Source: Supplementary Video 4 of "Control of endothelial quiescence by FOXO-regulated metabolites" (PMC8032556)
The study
The authors examine metabolites in endothelial cells, the cells that line blood vessels, and test what one of them, S-2-hydroxyglutarate (S-2HG), does to the behaviour of these cells in culture and in mouse retina.

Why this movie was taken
It is the treated half of a pair; a separate movie shows control cells. Human umbilical vein endothelial cells (HUVECs) were grown overnight in a 96-well plate, a uniform scratch was made with a wound-making tool, and the cells were washed and cultured in full medium with cell-permeable S-2HG (800 µM in most of the study's experiments; not restated for this movie). Single panel, bright-field, IncuCyte live imaging, no fluorescent marker. The scratch is the horizontal cell-free band. The printed clock runs from day 0, 0:00 to 22:40 (h:min) over 67 frames, about 20 min apart; the methods say images were taken hourly, so the exact interval is unsure. No scale bar is visible in the frames supplied.

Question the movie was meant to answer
How do S-2HG-treated endothelial cells behave around a scratch wound, and what happens to the cell-free area over time?

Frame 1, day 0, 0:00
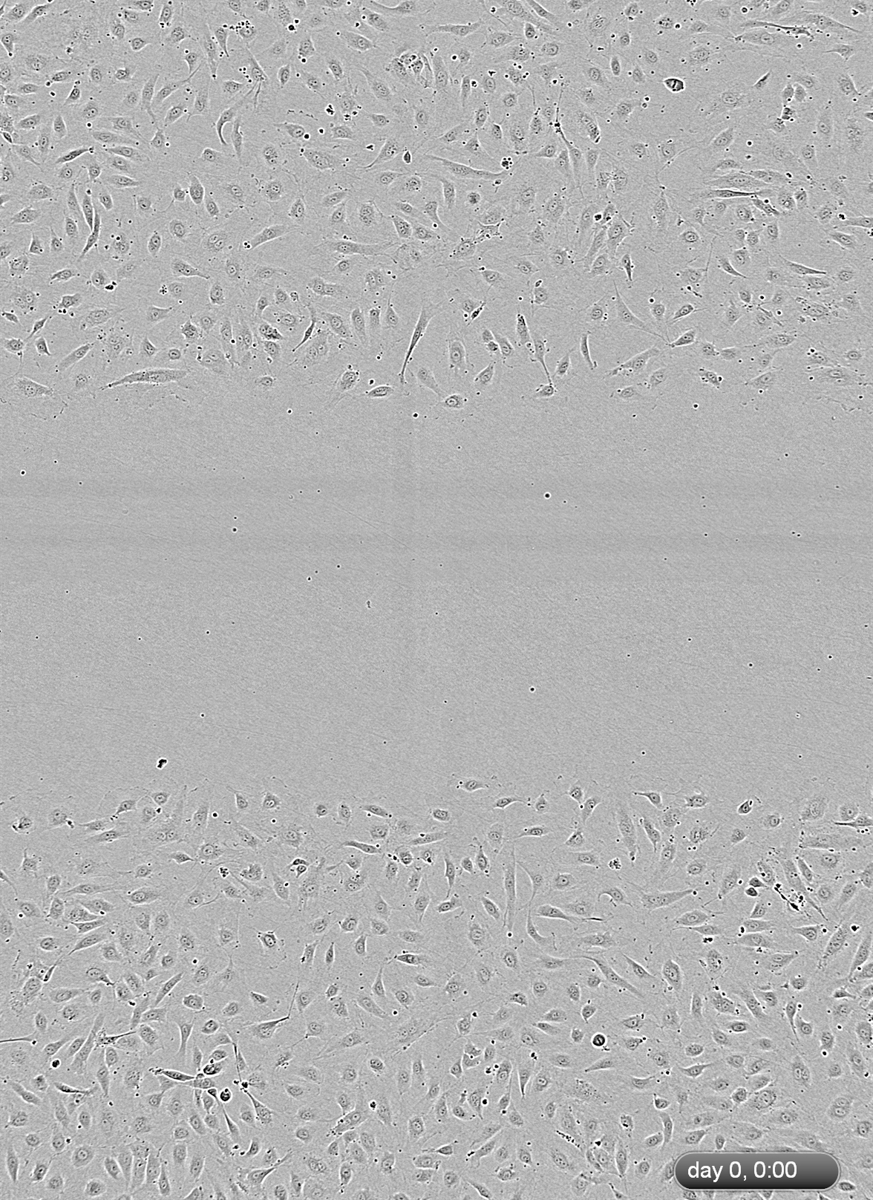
Human umbilical vein endothelial cells normally form a flat, single-cell lining held together by VE-cadherin junctions and anchored to matrix by integrins. When part of such a sheet is removed, cells at the free edge lose neighbours on one side. In other endothelial wound assays, they then polarise toward the gap, push out actin-driven lamellipodia and pull followers along through their junctions, while division can add cells behind. The movie tests how this response runs with cell-permeable S-2HG present. S-2HG is known to inhibit 2-oxoglutarate-dependent enzymes, including HIF prolyl hydroxylases and histone and DNA demethylases, so it could alter motility, proliferation or survival, perhaps partly through slower changes in gene expression.

At this first time point the sheet has been cut but closure has not begun: two populations face each other across a band about a third of the field high, empty except for scattered debris. Most cells are attached and spread, with clear nuclei and thin, low-contrast margins that make contacts hard to judge. The edge cells point in mixed directions, and only faint thin margins extend beyond some bodies, so they show no common polarity yet. A few rounded, refractile cells could be dividing or dying; one frame cannot separate these.

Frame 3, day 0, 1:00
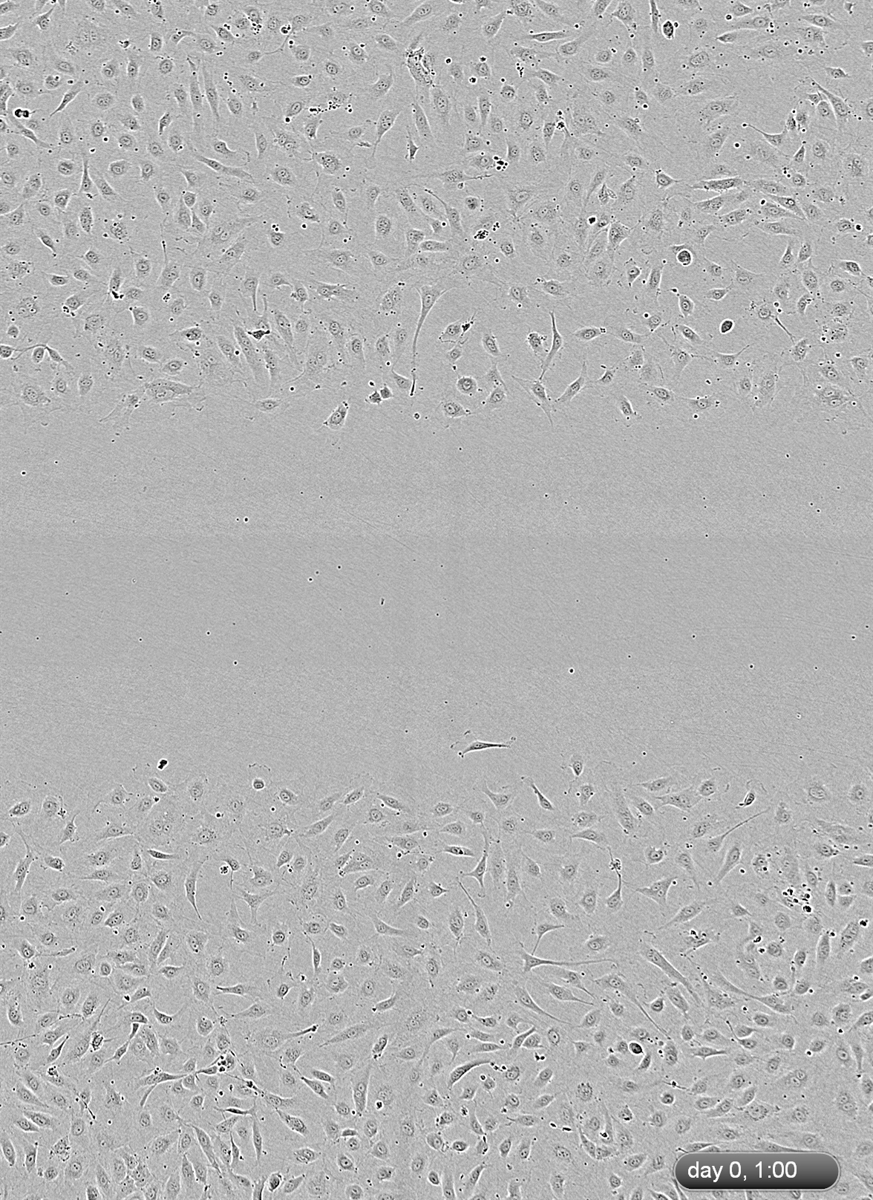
The wounded endothelium has begun to migrate, but so far as individual cells rather than a united front. The clearest case is a cell on the lower edge: it spreads a thin, arched margin toward the gap by 0:20, and by 1:00 it has moved a little over one cell length into the open space, narrowed, and separated from the cells behind it. Actin-driven protrusion and new integrin attachments probably power this advance, with its junctions to neighbours loosened or lost. Elsewhere both edges gain only slightly, and cells within the sheets keep changing shape and direction, so the monolayer is motile but not yet aligned toward the wound.

One rounded cell deep in the upper sheet looks paired by 0:20, which suggests division, while other cells have newly rounded by 1:00; their fate is still open. Nothing here can yet be attributed to S-2HG, and slower transcriptional effects would have had little time to act if treatment began after scratching.

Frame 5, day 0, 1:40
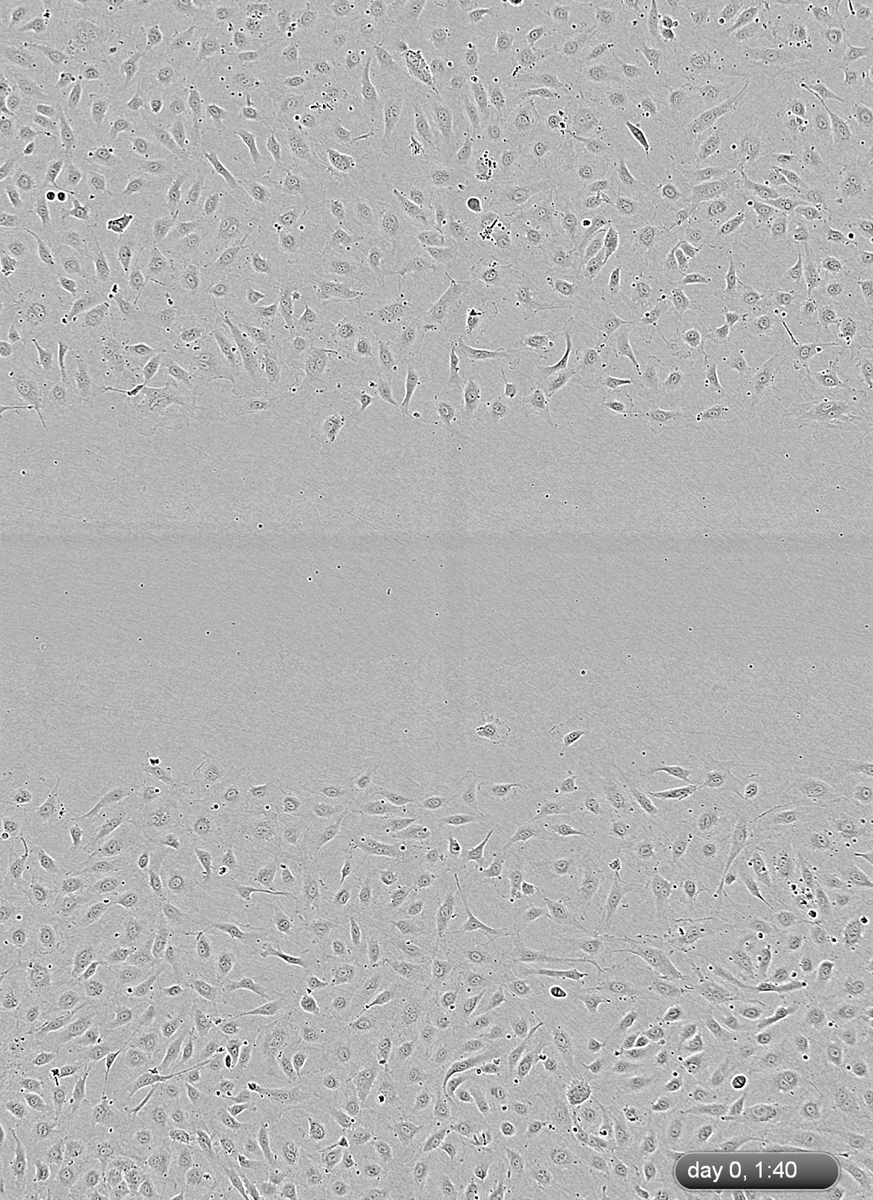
The endothelium is now dividing behind the wound while a few single cells leave its edge. A rounded cell deep in the lower sheet, whose fate was open at 1:00, becomes a pair at 1:20 and two small, flattening daughters by 1:40. A rounded cell in the upper sheet also becomes a pair by 1:40. Two newly rounded cells in the lower sheet show a dark central bar, probably chromosomes aligned at metaphase. Mitosis therefore still runs with S-2HG present, although these cells probably entered the cycle before the compound could affect it.

At the lower edge, the leading cell withdraws its long process and spreads a ruffled margin all around. With no single front, it gains little ground, as though it is re-choosing its direction. A second cell nearby moves steadily forward and separates from the sheet. Few cells follow, so the gap barely narrows and advance remains individual rather than collective.

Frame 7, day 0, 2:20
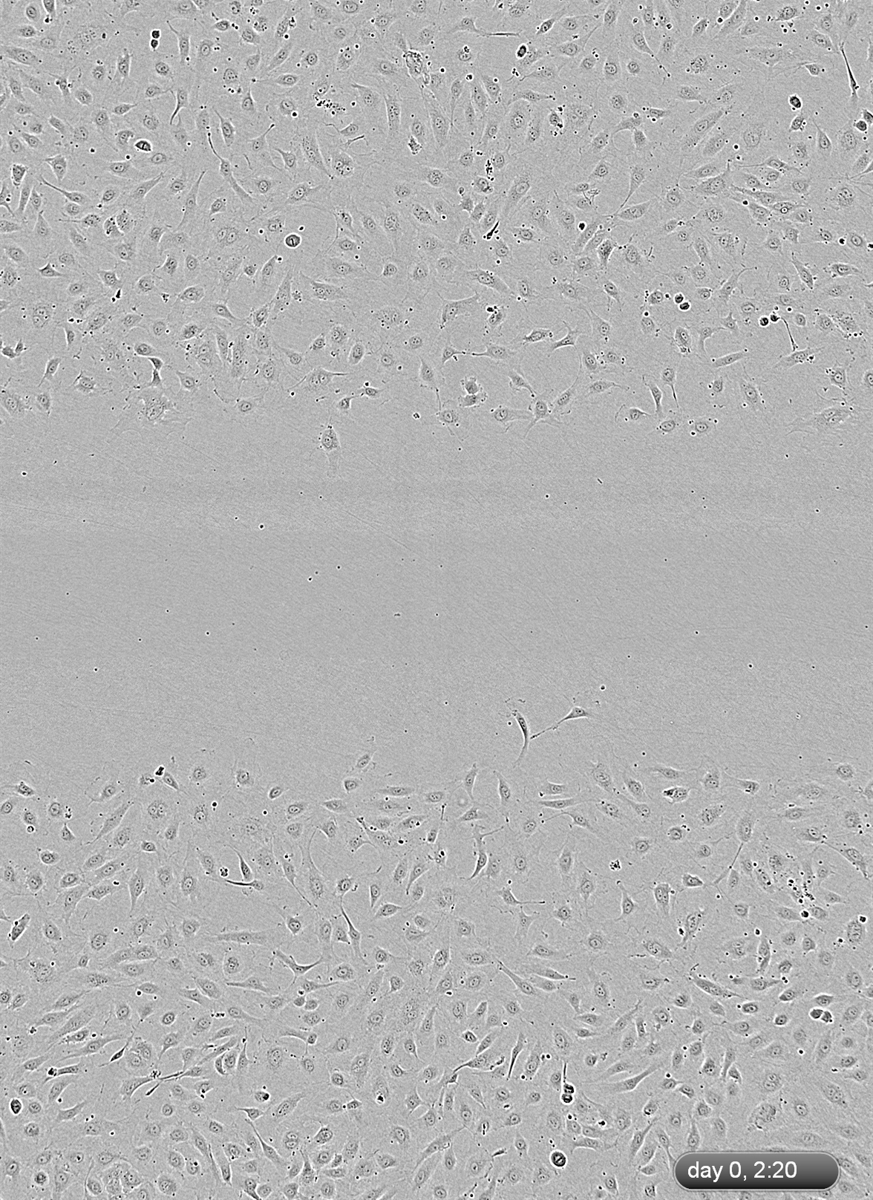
The leading cell at the lower edge has repolarised toward the wound. Ruffled all around at 1:40, it narrows by 2:00 and by 2:20 is a spindle with a thin, ruffled front facing the gap and a tail toward the sheet. This probably reflects Rac-driven actin protrusion confined to one end while actomyosin contracts the rest. Its companion advances a little further, trailing a long, thin process that reaches, or nearly reaches, the first cell. This could be brief adhesion between them or just slow rear release; without a junction marker, the two cannot be separated. Elsewhere the edges creep forward by only a fraction of a cell length, and the gap stays open.

Mitosis continues behind the wound. A newly rounded cell in the lower sheet, with a dark central bar at 2:00, is a pair by 2:20. The two probable metaphase cells from 1:40 are no longer rounded, consistent with completed division. Another dark, contracted cell becomes two dark spheres, which could be division or death.

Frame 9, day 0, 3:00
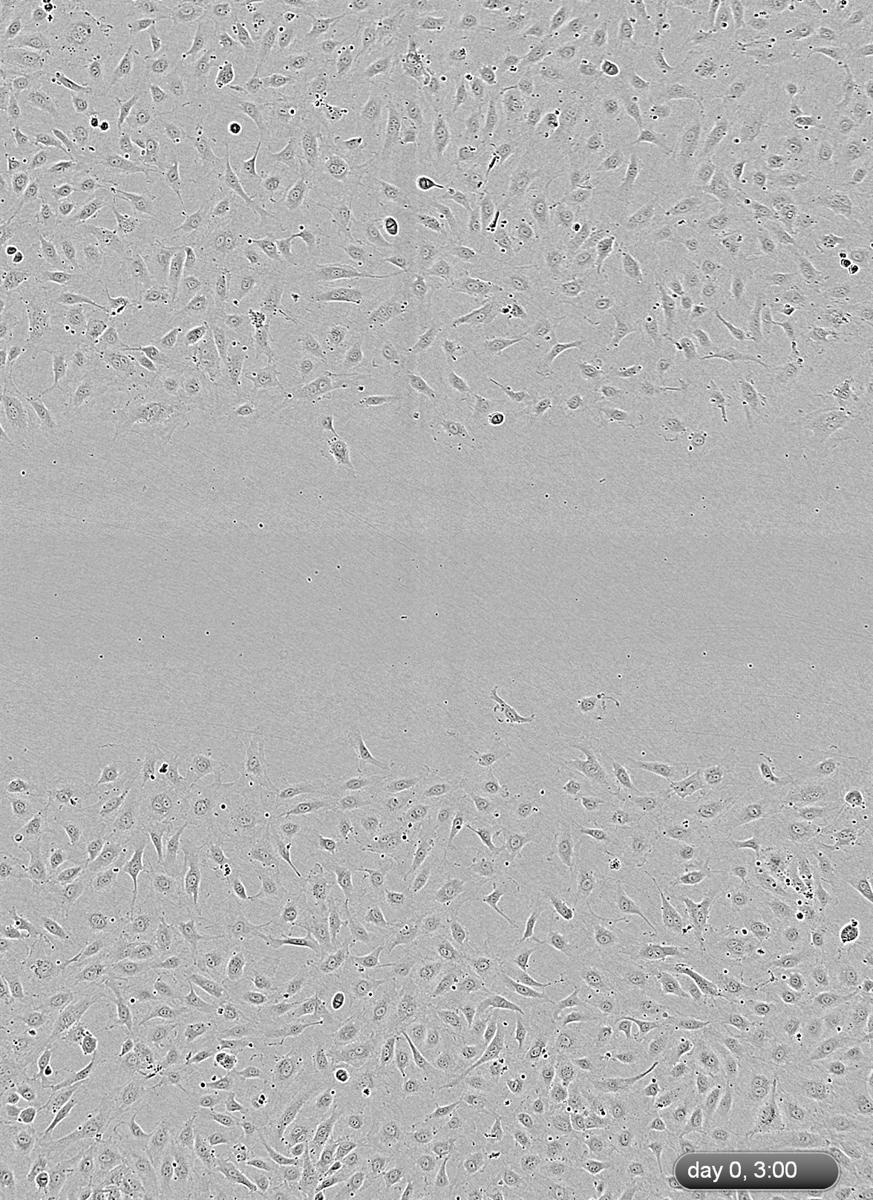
The front-most endothelial cells are still exploring rather than advancing steadily. The companion cell at the lower edge pulls in its long process by 2:40, ending any contact with the first cell, so that link was slow rear release or brief adhesion. By 3:00 it is compact, with a curved ruffle on one side. The first cell keeps a wound-facing front and a tail at 2:40, then loses the tail, turns oblique and extends processes from both ends. Both gain little ground, so the polarity seen at 2:20 was short-lived, probably because protrusions compete when no neighbours restrain them.

The upper edge has its own leader, a cell already slightly ahead of its neighbours at 1:00, which stretches toward the gap by 2:40 with another cell close behind. Most edge cells advance only a fraction of a body length, and the gap stays wide.

Several cells have newly rounded in both sheets, including one at the upper edge with a dark centre, probably mitotic. In the lower sheet, a spread cell contracts over both steps into a dark, granular sphere; this could be mitotic entry or early death.

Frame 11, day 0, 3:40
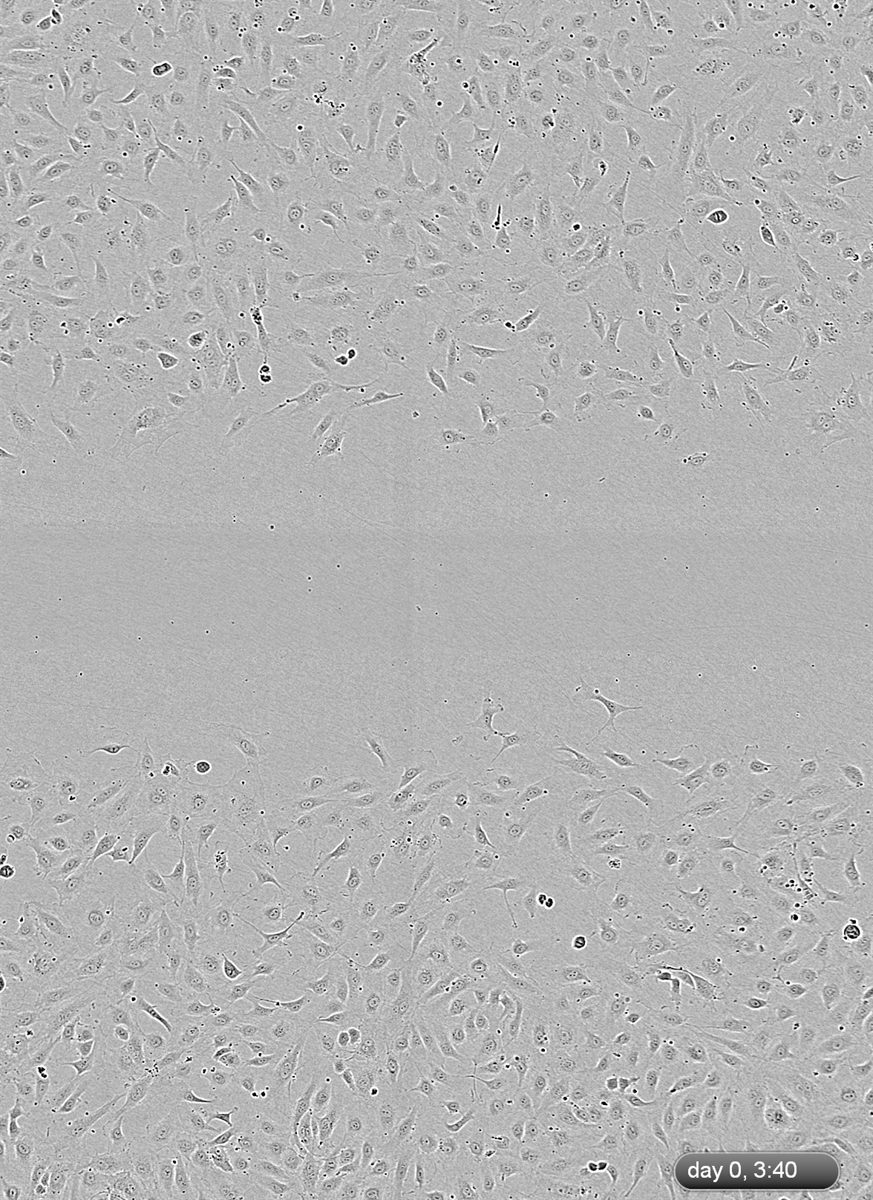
The endothelium divides at many sites while both edges creep inward, so that by 3:40 the wound band has lost roughly a quarter of its starting width. The dark-centred cell at the upper edge is a pair by 3:20 and no longer rounded by 3:40, so it was mitotic. Two rounded cells deeper in the upper sheet and two in the lower also become pairs by 3:20. Another in the lower sheet shows a central bar, probably a metaphase plate, then is a pair by 3:40. Early S-2HG exposure therefore does not prevent division, and rounded cells are about as common as in the paired control. The dark, granular sphere in the lower sheet rounds up cleanly by 3:20 and shows a bar-like centre at 3:40, which favours mitosis over death.

At the lower edge, the companion cell grows a long tail by 3:20 and is three-pronged by 3:40, its body hardly displaced. Competing protrusions probably pull against each other. A third cell has come up behind the first leader and appears to touch its rear, perhaps the start of a short chain.

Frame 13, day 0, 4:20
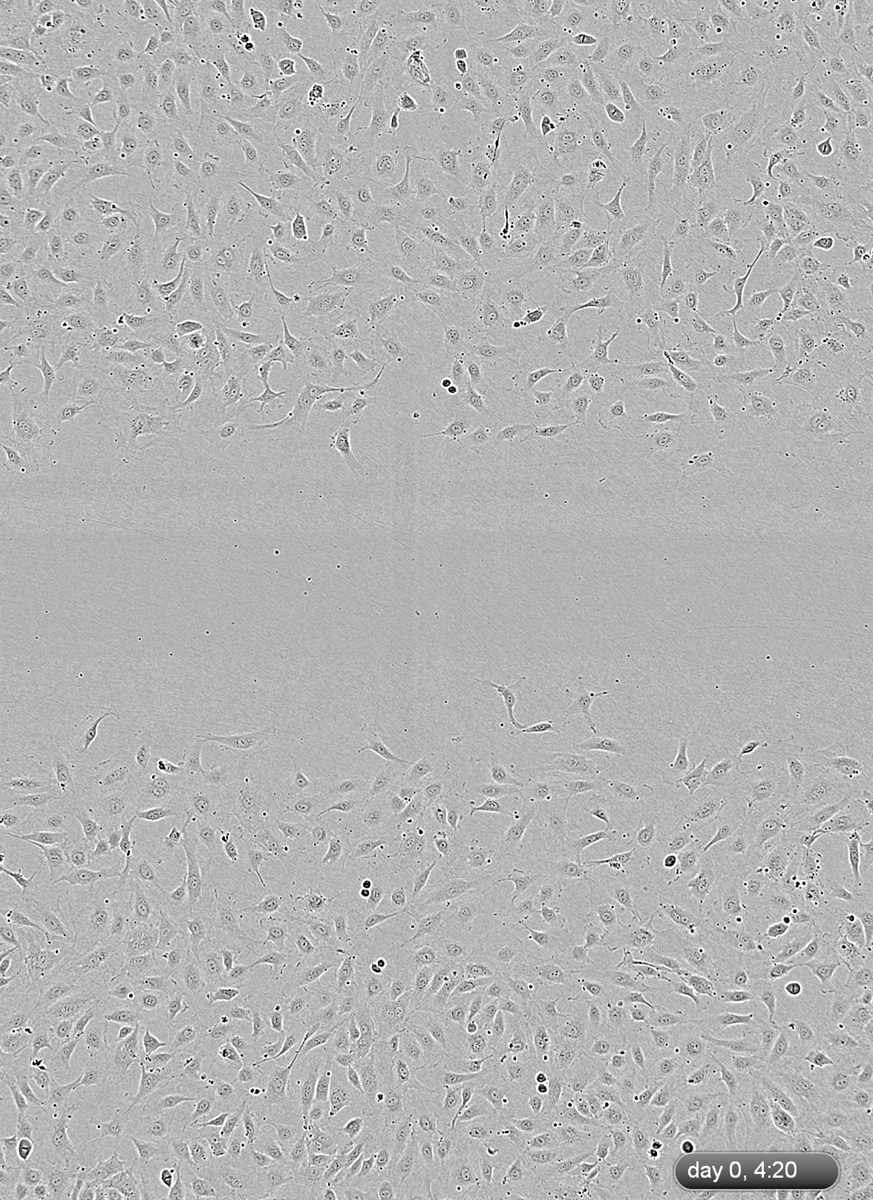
The endothelium is still trying to polarise toward the wound, with mixed success. On the lower edge, a spindle cell lying along the margin at 3:40 swings oblique by 4:00. By 4:20 it points into the gap and has advanced roughly a body length behind a thin, curved process. A neighbour instead stretches parallel to the edge, and another extends a long process by 4:00, then partly withdraws it. Front formation therefore remains a local, reversible choice, probably set by competing actin protrusions.

The first leader edges forward with its tail reaching the third cell, which supports the two-cell chain, although that follower now lies sideways and contact alone does not show pulling. The companion keeps several prongs and makes little headway.

Division continues: the granular sphere of the lower sheet splits into two cells by 4:00, which flatten by 4:20, so it was mitotic. A probable metaphase cell in the upper sheet is a pair by 4:00 and no longer rounded by 4:20. Three cells rounded at 4:00, one near the upper edge and two in the lower sheet, are pairs by 4:20. The gap narrows only slightly.

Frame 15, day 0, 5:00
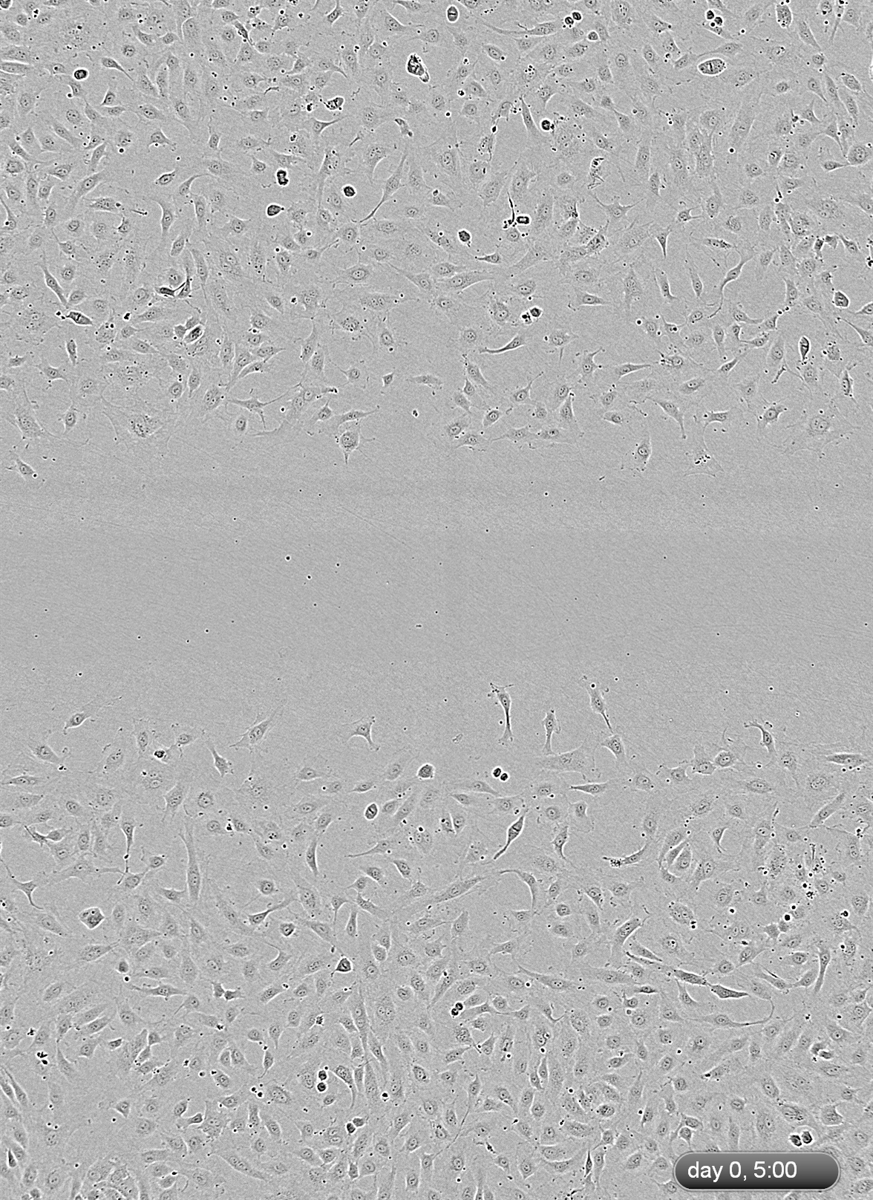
Cells at the lower edge are becoming better oriented toward the wound, but still individually. The cell stretched parallel to the margin at 4:20 draws in and becomes pronged by 4:40, then points obliquely into the gap by 5:00. The once three-pronged companion becomes a wound-facing spindle, its tail reaching back toward another cell, which suggests one protrusion has won over its rivals. The first leader lengthens behind a ruffled front without gaining ground. Its follower turns upright and separates, so the two-cell chain was transient. The cell with the curved process extends it further by 4:40, then shortens, making no lasting advance. Turning and protruding are thus faster than net travel, probably because rear release and traction are poorly coordinated, and the gap scarcely narrows.

Mitosis continues: a lower-sheet cell with a metaphase-like bar at 4:40 is a pair by 5:00, as is a rounded upper-sheet cell. Near the lower edge, a dark, contracted cell also becomes two spheres, probably daughters.

